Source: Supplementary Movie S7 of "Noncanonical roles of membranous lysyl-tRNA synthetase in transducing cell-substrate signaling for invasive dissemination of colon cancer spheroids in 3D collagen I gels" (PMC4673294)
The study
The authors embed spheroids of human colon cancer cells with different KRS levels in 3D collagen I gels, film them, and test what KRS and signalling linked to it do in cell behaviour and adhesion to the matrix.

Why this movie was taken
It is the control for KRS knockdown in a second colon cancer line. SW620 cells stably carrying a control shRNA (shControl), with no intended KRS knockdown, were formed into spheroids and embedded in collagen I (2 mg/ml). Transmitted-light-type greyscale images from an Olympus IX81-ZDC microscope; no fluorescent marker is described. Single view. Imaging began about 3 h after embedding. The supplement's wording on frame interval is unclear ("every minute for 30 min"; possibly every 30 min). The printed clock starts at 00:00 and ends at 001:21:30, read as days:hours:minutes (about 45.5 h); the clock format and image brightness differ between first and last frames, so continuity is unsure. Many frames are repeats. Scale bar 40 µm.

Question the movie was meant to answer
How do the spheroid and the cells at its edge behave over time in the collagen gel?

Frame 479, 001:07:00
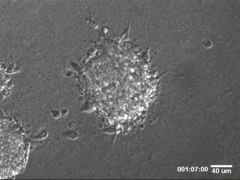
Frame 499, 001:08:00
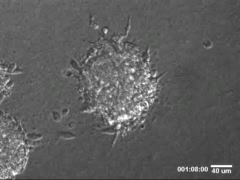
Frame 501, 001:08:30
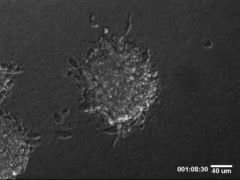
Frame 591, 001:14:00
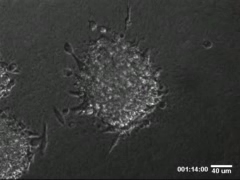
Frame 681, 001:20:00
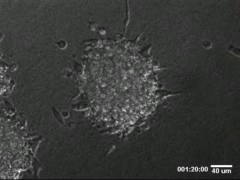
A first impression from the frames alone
A follower takes on a spindle shape only after the leader has broken away. For about 15 h the chain has one tapered leader while its followers stay round. After the leader separates at about 001:04:30, one follower becomes teardrop-shaped, then oval, and by about 001:10:00 a lasting spindle, although it barely moves and points in a different direction. Inference: the leader may have suppressed its neighbours' polarity through cell-cell contact or tension, and its loss may have released a new leader. This would resemble the leader-follower hierarchies known in collective migration. The delay could also be maturation after the probable division, or the effect of approaching rim processes. This is a single case.

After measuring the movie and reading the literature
Follower cell elongates hours after leader leaves
In one cell of one three-cell chain, the middle cell started to point about 1 h or more before the front cell broke away and became a lasting spindle about 4.5 h after the break, so release from the leader is not shown by this movie.

What is missing comes first: no leader was removed experimentally, no force or junction was imaged, and only one SW620 chain can be followed. Cause is therefore untested.

In that one chain, three cells lie in collagen between two spheroids. The lower cell tapers from about 12 h while the two behind it stay round. The neck between lower and middle cell opens at about 1:04:00-1:04:30. The middle cell ends as a lasting spindle. So the broad sequence is real, and drift is excluded by still debris.

The timing that carried the interpretation is wrong. The middle cell is already pointed at 1:03:00, with the neck still attached. After the break it stays compact for about 4.5 h: aspect ratio is 1.1-1.5 to frame 501, then 2.4 at 509 and 3.5-4.3 at 525, at all three thresholds. The isolated control cell stays at 1.4-1.7. The early point fades and a new lower-right pole forms, although an exposure step makes the fading less certain.

A rim cell passes just then. The edge gap falls from 30 px to 8 px at 509 and 7 px at 517, though part of the last fall is the cell growing towards it. Against a trigger, 2 of 3 round-to-spindle changes followed had no such passer seen. I keep it only as a possibility.

Release from a leader fares no better. Of five detached cells followed, two elongated and three rounded; the sample is hand-picked and mixes two cell lines. A cell with no neighbour stays round. In HCT116, several members of an intact chain are elongated together. Knockdown SW620 movies offer no chain. Release is not disproved for this cell, only unsupported.

The default account is asynchronous shape switching. SW620 cells are known to be round and to elongate when Rho-ROCK and Rac balance is altered by drugs; spontaneous switching here is inferred. In cranial neural crest, true leader ablation lets followers repolarise within minutes, unlike the hours here.

The source paper prints this group in Fig 1B without remark, and its Fig 1C-F, Fig 4A and supplement do not analyse follower shape. What remains is one ordinary, corrected example with low interest.

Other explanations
(a) Release from leader suppression, 0.1. For: lasting spindle follows break; the S6 cell elongates after detaching. Against: point before break; about 4.5 h lag; new axis; an isolated cell with no leader stays round for the whole movie, although it may be unhealthy; 3 of 5 detached cells rounded; in S6 several members of an intact chain are elongated together at 531-591, one of the reader's refuters, in HCT116 only.
(b) The middle cell's own polarising, or shared tension, helped cause the break, 0.1. For: point appears first, facing away from the leader. Against: leader stretching towards the other spheroid could break the neck alone; no force measured.
(c) Recovery after division, 0.05. A change of shape at frames 87-127 suggests division, but over 20 h earlier and daughter identity is uncertain.
(d) Drift, focus or exposure step, below 0.02: still debris, control cell unchanged across 501, spindle persists about 200 frames.

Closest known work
Nearest opened: PMC3492328: untreated SW620 are round and blebbing and elongate with PDGF plus ROCK inhibitor. Same line and shape change; different in being drug-induced, without a chain or leader.
PMC4893160 (opened): in zebrafish cranial neural crest, followers replace ablated leaders within 5 min; trunk leader/follower identities are fixed. Same question, real intervention; here none, and hours of lag.
PMC3368365 (opened by keyword): SW620 on collagen I with ROCK inhibitor; passages returned describe no leader events.
Abstract only: PMC10760762 (leaders elongate along aligned collagen), PMC6155084 (aligned ridges make melanoma cells elongate), PMC4552721 (contact repolarises neural crest protrusions).
Left as new: only one timed, unperturbed SW620 example, cause unknown.

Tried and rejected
The first passer tracker was contaminated by spheroid pixels; replaced by seeded edge-gap measurement. Segmentation failed at 221-283 and 307 and is noisy to 385. A misplaced lone-cell crop was repeated and measured. Notch1-Dll4 search found nothing closer. Passing-cell trigger was demoted after the count 1 of 3.

